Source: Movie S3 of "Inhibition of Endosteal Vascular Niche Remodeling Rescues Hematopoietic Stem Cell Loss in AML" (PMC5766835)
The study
The authors use intravital microscopy to film bone marrow in living, anaesthetised mice, and ask how acute myeloid leukemia (AML, an MLL-AF9-driven mouse model) affects blood vessels, other marrow cells and normal blood formation.

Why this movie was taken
It is part of the description of marrow blood vessels in mice with and without AML. Two panels, each a single optical plane from a different mouse. Left, "Control": a Flk1-GFP mouse reconstituted with healthy mTomato+ hematopoietic cells. Right, "AML": a Flk1-GFP mouse infiltrated with mTomato+ AML cells. Green is the GFP signal (Flk1-GFP marks endothelial cells, which line the vessels); blue is Cy5-dextran, 500 kD, injected to label the blood inside vessels; red is healthy hematopoietic cells on the left but AML cells on the right. The caption gives one image every 156 ms for 4 min 24 s; printed clocks start at 0 s and end at 264 s (left) and 269 s (right). The file may not keep every image. Any arrowheads were added by the authors. No scale bar is visible in the frames supplied.

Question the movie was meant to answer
What can be seen in the vessel wall and inside the vessel over time, and does it differ between the control and AML mouse?

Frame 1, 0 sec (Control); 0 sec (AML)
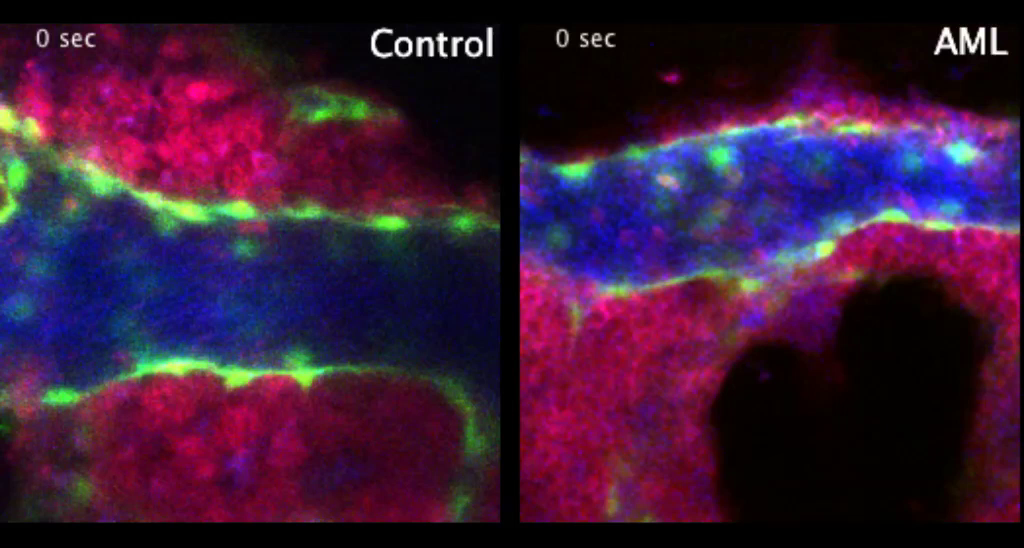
Bone marrow vessels are tubes of flattened endothelial cells that carry blood and form the gate through which blood cells enter and leave the marrow. In both mice the Flk1-GFP endothelium forms a thin lining with thicker swellings, probably where nuclei sit. The 500 kD dextran, large enough to be held mostly in plasma, fills the lumen, so both vessels are perfused. The wall is largely continuous in this plane, and in the control it bends away at one end, suggesting a branch.

Outside the wall, healthy hematopoietic cells pack the control marrow, while AML cells crowd against the vessel in the leukemic mouse. Large unlabelled areas there may be bone or fat. The AML vessel is narrower here, but one optical plane per mouse cannot establish constriction.

Rounded GFP-positive bodies also lie within both lumens, faint in most of the control and brighter in the AML vessel. They could be circulating or adherent cells, detaching endothelium, or endothelial cells of the wall just above or below the plane. Flowing cells should change position between images, whereas wall or attached cells should stay. The series therefore tests what is fixed, what moves, and whether leukemia changes this. A single frame cannot show flow, leakage or detachment.

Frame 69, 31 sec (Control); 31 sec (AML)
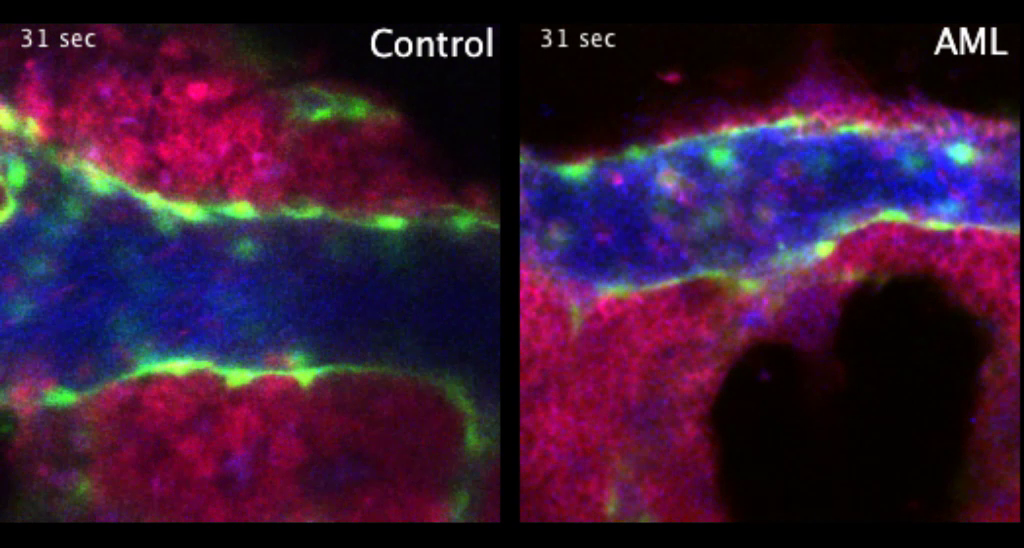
Blood carries small GFP-positive particles and mTomato+ AML cells the same way along a stable endothelial tube. The authors mark particles repeatedly in the AML vessel, at about 4 to 5, 8 to 9, 13 to 17, 22 to 26 and 29 s. Particles seen in successive images, 0.47 s apart, step downstream, fastest in mid-lumen at up to about ten AML-cell diameters per second. Each looks less than half as wide as an AML cell. They could be endothelial fragments carried by blood, but their origin is not seen here.

Over 31 s the Flk1-GFP linings keep their shape, and the larger rounded GFP-positive bodies stay put, so these are probably wall cells just above or below the plane, or firmly attached cells. One of them looks mixed with mTomato at 0 and 31 s but mainly GFP in between, as AML cells pass over it.

In the control, healthy mTomato+ cells move slowly against the lining. One slides about three cell diameters in 30 s, and others stay in place for many seconds, consistent with rolling and adhesion. Cells in mid-lumen appear only as faint oblique streaks, as expected for much faster flow there.

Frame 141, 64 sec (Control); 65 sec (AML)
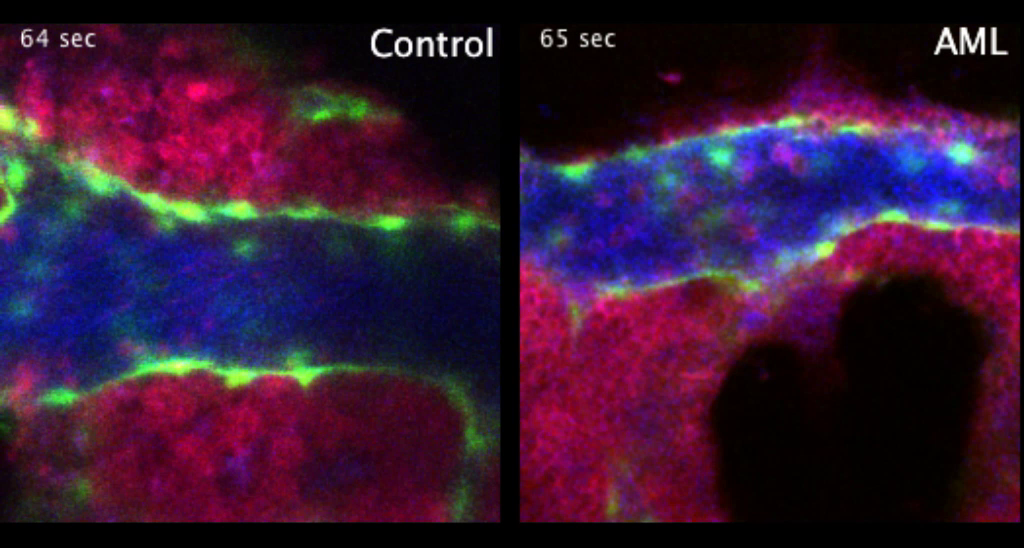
The AML vessel keeps delivering small GFP-positive particles past a wall that is not visibly changing. The authors mark passages at about 37 to 38, 42 to 43, 46 to 50, 52 to 53, 56 and 59 to 60 s. A particle can often be followed downstream through successive images; one near the wall takes about 4 s, from 46 to 50 s, to travel much of the visible vessel. These are therefore bodies carried by flow. Their strong GFP signal comes with little extra dextran signal, which argues against dye aggregates. Endothelial fragments from injured or dying cells would fit, but no piece is seen leaving this wall.

mTomato+ AML cells, some ring-shaped, stream past the fixed GFP-positive bodies. One beside the lining next to the leukemic marrow moves only about two cell diameters between 34 and 65 s, so some AML cells roll or stick.

The control lining is equally stable. Its lumen shows two faint GFP streaks, at 41 and 51 s, each in a single image; they could be rare particles in faster flow. A healthy mTomato+ cell held against the control lining since about 10 s is released near 62 s.

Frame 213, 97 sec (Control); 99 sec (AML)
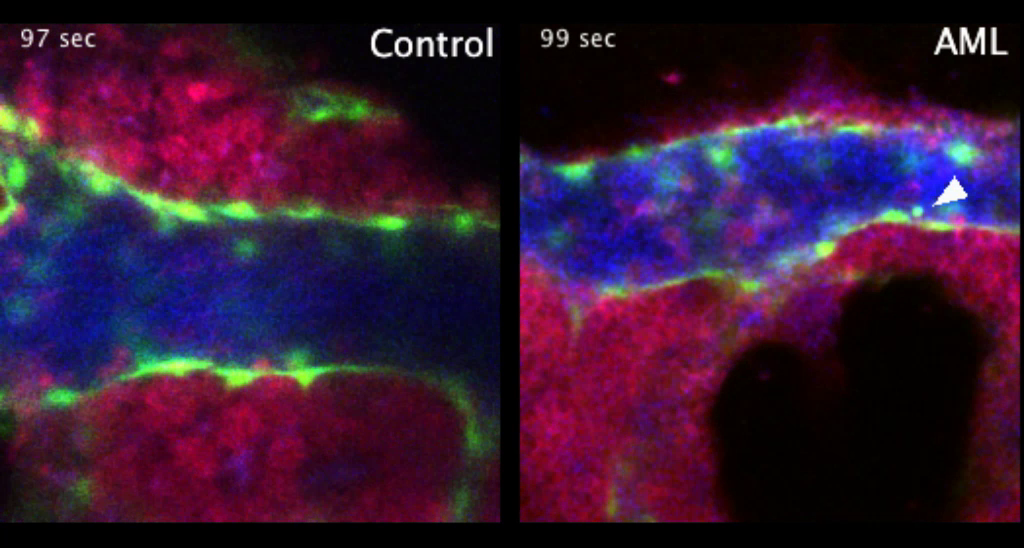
GFP-positive particles now travel along the AML vessel wall rather than merely appearing beside it. The authors mark single passages at 70 and 74.5 s, then none until about 87.5 s. One particle then enters at the upstream end and follows the lining downstream, crossing the field by about 96 s. A second enters at about 93 s and takes the same route, reaching the downstream end at 99 s. The two are in view together at 94 s, so they are separate particles on one near-wall path, not one particle held in place. Both move about three AML-cell diameters per second, well below the speed of mid-lumen particles, as expected where flow slows near a wall. They skim past the thick endothelial swellings without stopping for long.

Both are visible upstream before passing the lining in view, which favours debris released elsewhere; the lining neither thins nor opens. An mTomato+ AML cell that had crept along the same side leaves at about 73 s.

In the control, one faint GFP streak appears at 66 s. Healthy mTomato+ cells keep rolling along the lining, and one stays in the same place on the opposite lining from about 40 s onward.

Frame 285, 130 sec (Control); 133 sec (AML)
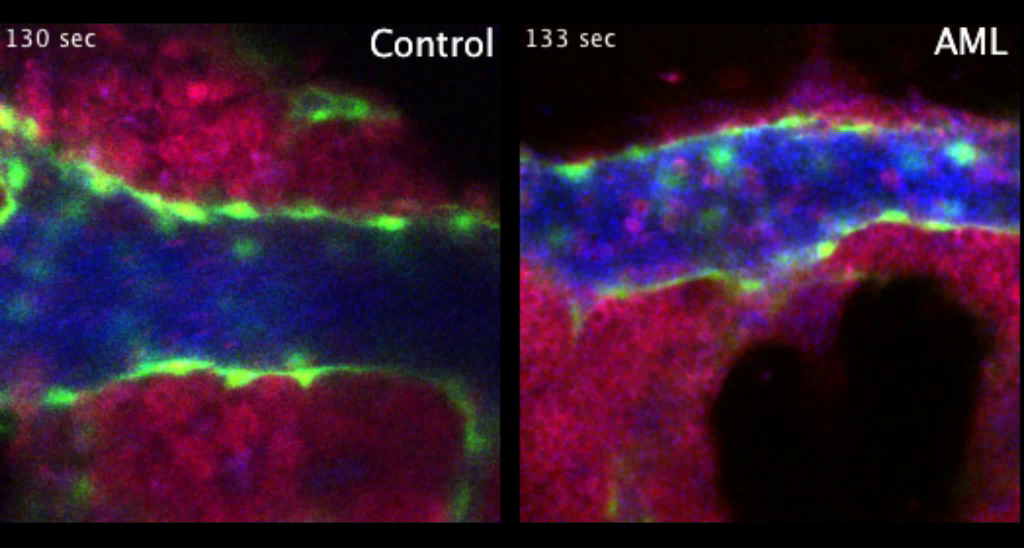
GFP-positive particles keep passing through the AML vessel. The second near-wall particle leaves the downstream end at about 101 s. Others cross nearer mid-lumen at 101 to 103 s and 106 to 109 s, moving about seven AML-cell diameters per second, and more pass at 115 and 118 to 119 s. At 130 to 131 s a larger GFP-bright body, nearly the size of an AML cell, moves downstream through three successive images. Its mTomato-channel signal moves with it and is stronger than in the small particles, so it could be a detached endothelial cell or large fragment, an AML cell carrying GFP material, or an autofluorescent cell.

Most mTomato+ AML cells stream past, but one stays beside the lining next to the leukemic marrow from about 107 s onward, consistent with adhesion. The larger GFP-positive bodies embedded in the view stay fixed, and the lining shows no gap.

In the control, the mTomato+ cell held on one lining since about 40 s is released near 109 s and travels along the wall over the next 8 s. Another pauses on the opposite lining at about 112 to 117 s and then moves on. These are healthy cells rolling, stopping and letting go.

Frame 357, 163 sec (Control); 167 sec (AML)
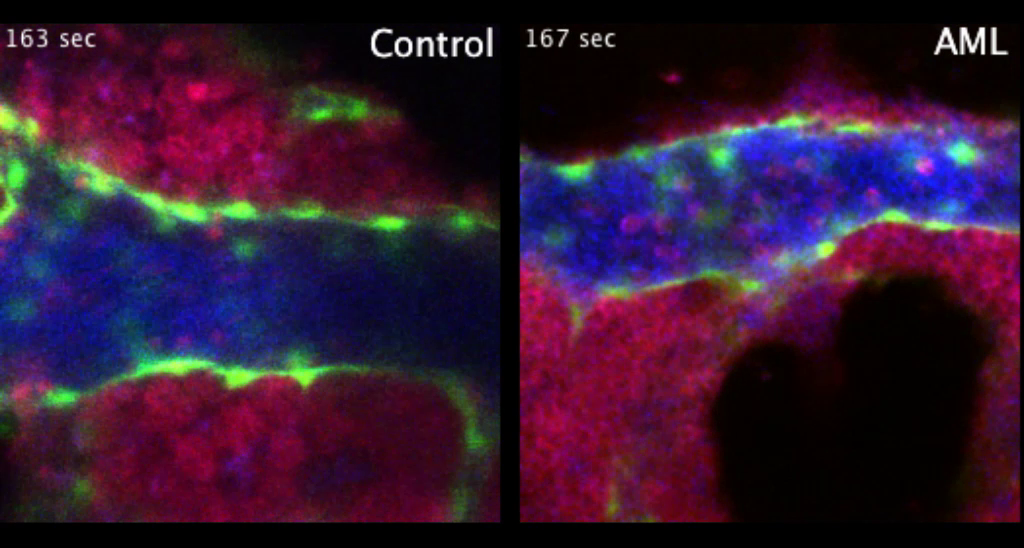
The AML vessel keeps carrying GFP-positive debris and leukemic cells. From 139 to 144 s two particles pass almost together along the lining on the side away from the large leukemic mass; the one slightly farther from the wall is faster and overtakes the other. It briefly overlaps an mTomato+ AML cell at 140 s and then separates from it, so a single image can make a particle look attached to a cell. More particles pass at 149, 151 to 152 and 162 to 164 s, and another is marked at 167 s. The particle seen near a large fixed GFP-positive body at 144 s had already been followed past from upstream, so that body did not shed it.

The mTomato+ AML cell held beside the opposite lining stays until about 150 s, a stop of some 40 s, while others stream past. Dextran signal outside the lining persists without spreading. It could be earlier leakage or a small vessel cut obliquely, but leakage is not seen happening here.

In the control, mTomato+ cells again roll along both linings, including one that starts along the lining near 161 s. Both linings are unchanged, and no GFP particle is evident in the control.

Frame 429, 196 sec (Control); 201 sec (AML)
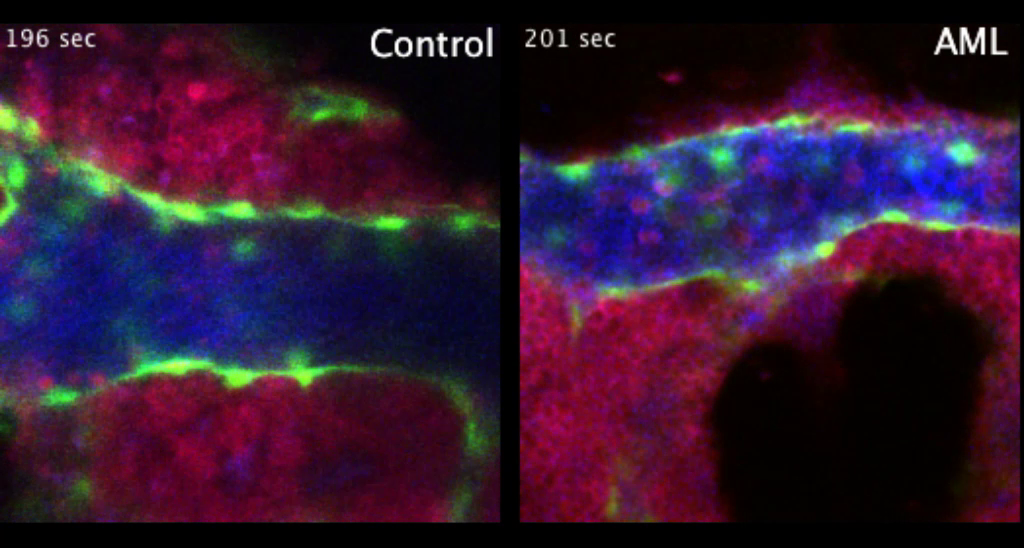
GFP-positive particles pass through the AML vessel in bursts, several of them hugging the lining beside the leukemic marrow. One moves along this lining from about 169 to 175 s. Another approaches from upstream at 181 s, passes over a thick endothelial swelling and follows the wall until 189 s. During its slow journey, others overtake it nearer mid-lumen or along the opposite side, at 182 to 184 and 185 to 188 s. As it reaches the downstream end, a new one enters upstream. More pass at 191 to 193 s; none is marked between about 175 and 182 s or from 193 to 201 s.

The swellings and linings keep their shape. The 181 s particle was visible upstream before reaching the swelling, so it was not shed there. The 169 s particle is first distinguishable against the thin lining, where local release and arrival from just outside the plane look alike.

mTomato+ AML cells stream past, while a few creep along the same wall. In the control, an mTomato+ cell rolls along one lining from about 161 to 196 s, averaging roughly one cell diameter every 3 to 4 s. That lining is unchanged and shows no comparable GFP particle.

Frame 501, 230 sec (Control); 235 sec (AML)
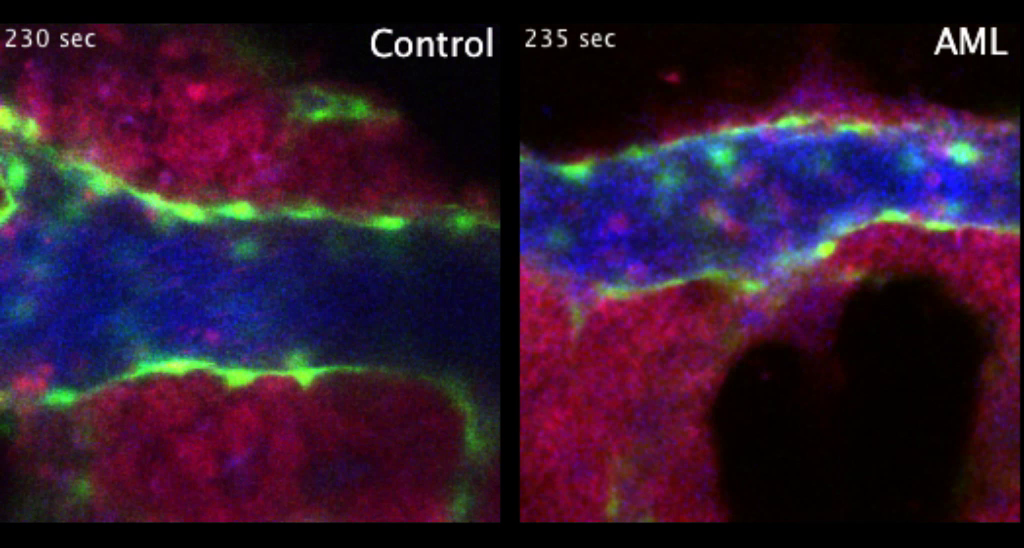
The AML vessel carries GFP-positive particles in its densest run so far, along the wall and through the lumen together. A very bright one crosses at 206 to 209 s. Another follows the lining beside the leukemic marrow from 209 to 215 s, and more pass at 212 to 217 and 218 to 221 s. A further wall-hugging particle travels from about 225 to 231 s, with a faster one overtaking it at 226 to 229 s. Particles near the wall move about three AML-cell diameters per second, so several seen along this side are separate bodies on one slow path.

Two of them, at 209 and 225 s, are first clearly resolved on the same thick endothelial swelling beside a side junction. Release there is possible, but the swelling keeps its shape, and particles arriving by the junction or from just outside the plane would look the same. The faint stretch of lining farther downstream was there before, so it is not a new break.

mTomato+ AML cells stream past, and some roll slowly by the wall. In the control, an mTomato+ cell stops beside the lining at about 220 s, and others gather upstream of it by 230 s; no comparable GFP particle is evident.

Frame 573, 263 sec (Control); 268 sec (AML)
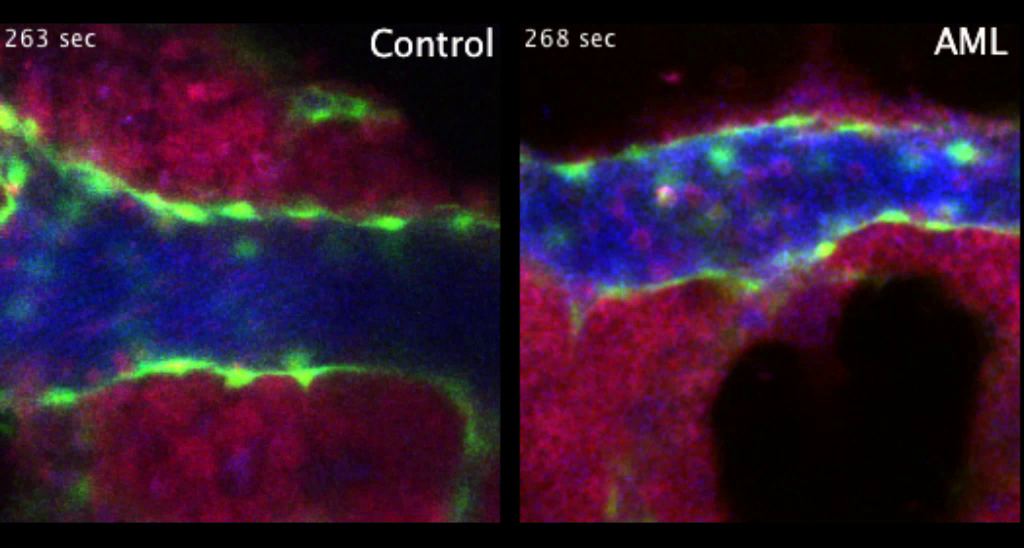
GFP-positive debris continues along an intact-looking AML lining. One particle crosses at 236 s. Another travels along the lining on the side away from the leukemic mass from about 243 to 250 s. At 246 s it is passing between that wall and a large fixed GFP-positive body; it was already visible upstream, so neither shed it there. More pass at 257 to 258 and 259 to 263 s, with none marked between about 249 and 257 s. Detachment from this wall is not seen.

At 268 s a roughly cell-sized body shows strong mTomato and GFP together. The mTomato part is an AML cell that can be followed downstream over the preceding second, and a smaller GFP spot has moved close to it. It could be a particle overlapping the cell or GFP material attached to it. Other AML cells stream past or roll slowly beside the wall.

In the control, the mTomato+ cells gathered upstream at 230 s move along the lining and spread out by 263 s, covering about four or five cell diameters, while the cell that stopped near 220 s stays. They roll onward rather than simply vanish, consistent with weak, repeated adhesion. No comparable GFP particle is evident there.

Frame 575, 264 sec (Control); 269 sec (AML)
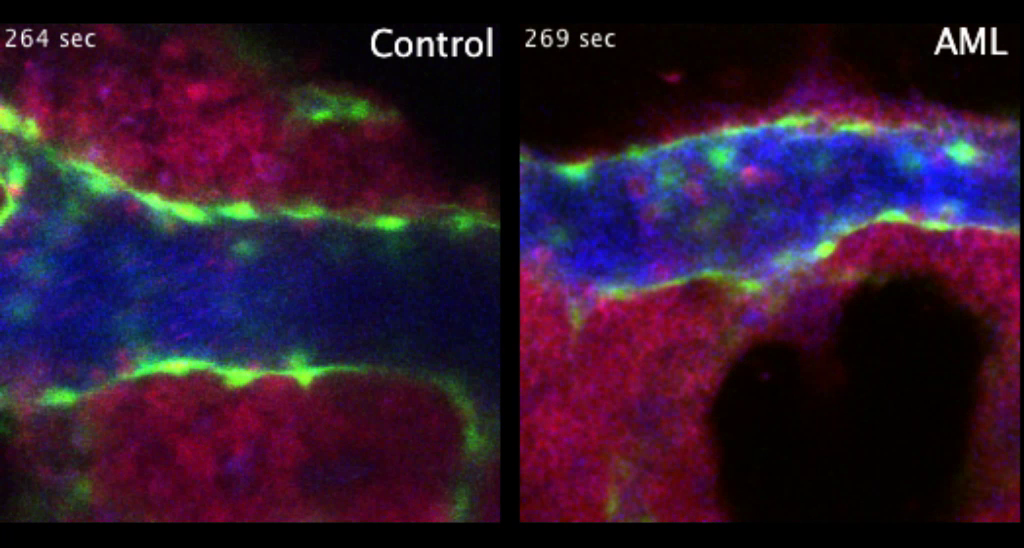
Blood in the AML vessel moves AML cells and GFP-positive debris downstream at different speeds while the endothelium stays still. Half a second after the mixed-signal body appeared, it separates: the mTomato+ AML cell has moved about two and a half cell diameters downstream, and a fainter GFP spot trails behind it. The body was therefore probably an AML cell passing a GFP particle, perhaps at a slightly different depth, rather than one cell carrying both labels. This spot is not marked by the authors, so their arrowheads need not include every particle.

Neighbouring AML cells shift the same way, by roughly two cell diameters between images, so the direction is clear. In this last second a cell covers only about a fifth of the visible vessel; crossing it would take several seconds.

Neither lining thins or opens, and the control shows no distinct change. The series supports repeated transport of small GFP-positive bodies, probably endothelial debris, through this leukemic vessel. Release from the wall is not shown, and one vessel per mouse cannot establish leukemia as the cause.

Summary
Bone marrow endothelium forms a thin, living tube that confines plasma and carries blood cells past the marrow. In both mice the Flk1-GFP lining kept its shape from 0 s to the end (264 s control, 269 s AML), and dextran showed that both lumens stayed filled with plasma. Larger GFP-positive bodies within both lumens also stayed in place, so they are probably wall cells just outside the plane or firmly attached cells.

Blood moved past this fixed frame. In the AML vessel, small GFP-positive particles passed again and again from about 4 s to the end, with pauses of up to about 14 s between marked sightings. They travelled downstream with the AML cells, at about three AML-cell diameters per second near the wall and seven to ten in mid-lumen. One larger GFP-bright body, nearly cell-sized, passed at 130 to 131 s. Most AML cells streamed past, but a few crept along the wall or stayed there for some 40 s. In the control, mid-lumen cells appeared only as oblique streaks, while healthy mTomato+ cells rolled, stopped for up to about 70 s and let go along both linings.

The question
The movie answers partly. Both walls stayed intact and stable (compare 0, 64/65, 163/167 and 264/269 s). The clear difference lay inside the vessels: the authors mark GFP-positive particles in 191 of 575 images of the AML vessel, and many can be followed for seconds (88 to 101, 181 to 189, 209 to 215, 243 to 250 s). The control lumen, larger in this view, showed only three faint GFP streaks, each in one image (41, 51 and 66 s). The particles carry strong GFP with little extra dextran signal, so dye aggregates are unlikely. This suggests that endothelial debris circulates in this leukemic vessel, perhaps from damaged endothelium. Several particles were already visible upstream of the wall they passed, and no piece was clearly seen leaving it. Faster control flow could dim or hide particles, and one vessel per mouse cannot establish leukemia as the cause.

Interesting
1. Blood probably flows more slowly in the AML vessel. Its cells and particles stay round and can be followed between images, whereas control cells are sheared into oblique streaks, as fast cells would be. Slow flow would lower shear on endothelium and make particles easier to catch. In human AML xenografts, marrow vessels are leaky and some areas poorly perfused [PMC5598545]; no leakage was seen developing here. Confidence is moderate for these two vessels, low for leukemia as the cause; line scans in matched vessels would measure velocity.

2. Where do the particles come from? Two wall-hugging ones (209 and 225 s) are first resolved on the same endothelial swelling beside a side junction, but that swelling does not visibly change. Local shedding, arrival by the junction and entry from just outside the plane all remain possible. Confidence in any one is low; fast imaging of a thin volume, with endothelial and cell-death markers, could separate them.

3. Both healthy cells in the control and AML cells in the leukemic vessel stop and creep along the wall, so wall contact is not peculiar to leukemia. Selectins are candidates, since AML blasts are known to bind endothelial selectins [PMC6770432]. Confidence is high for slow wall motion, low for mechanism; adhesion-blocking antibodies with flow measurement would test it.

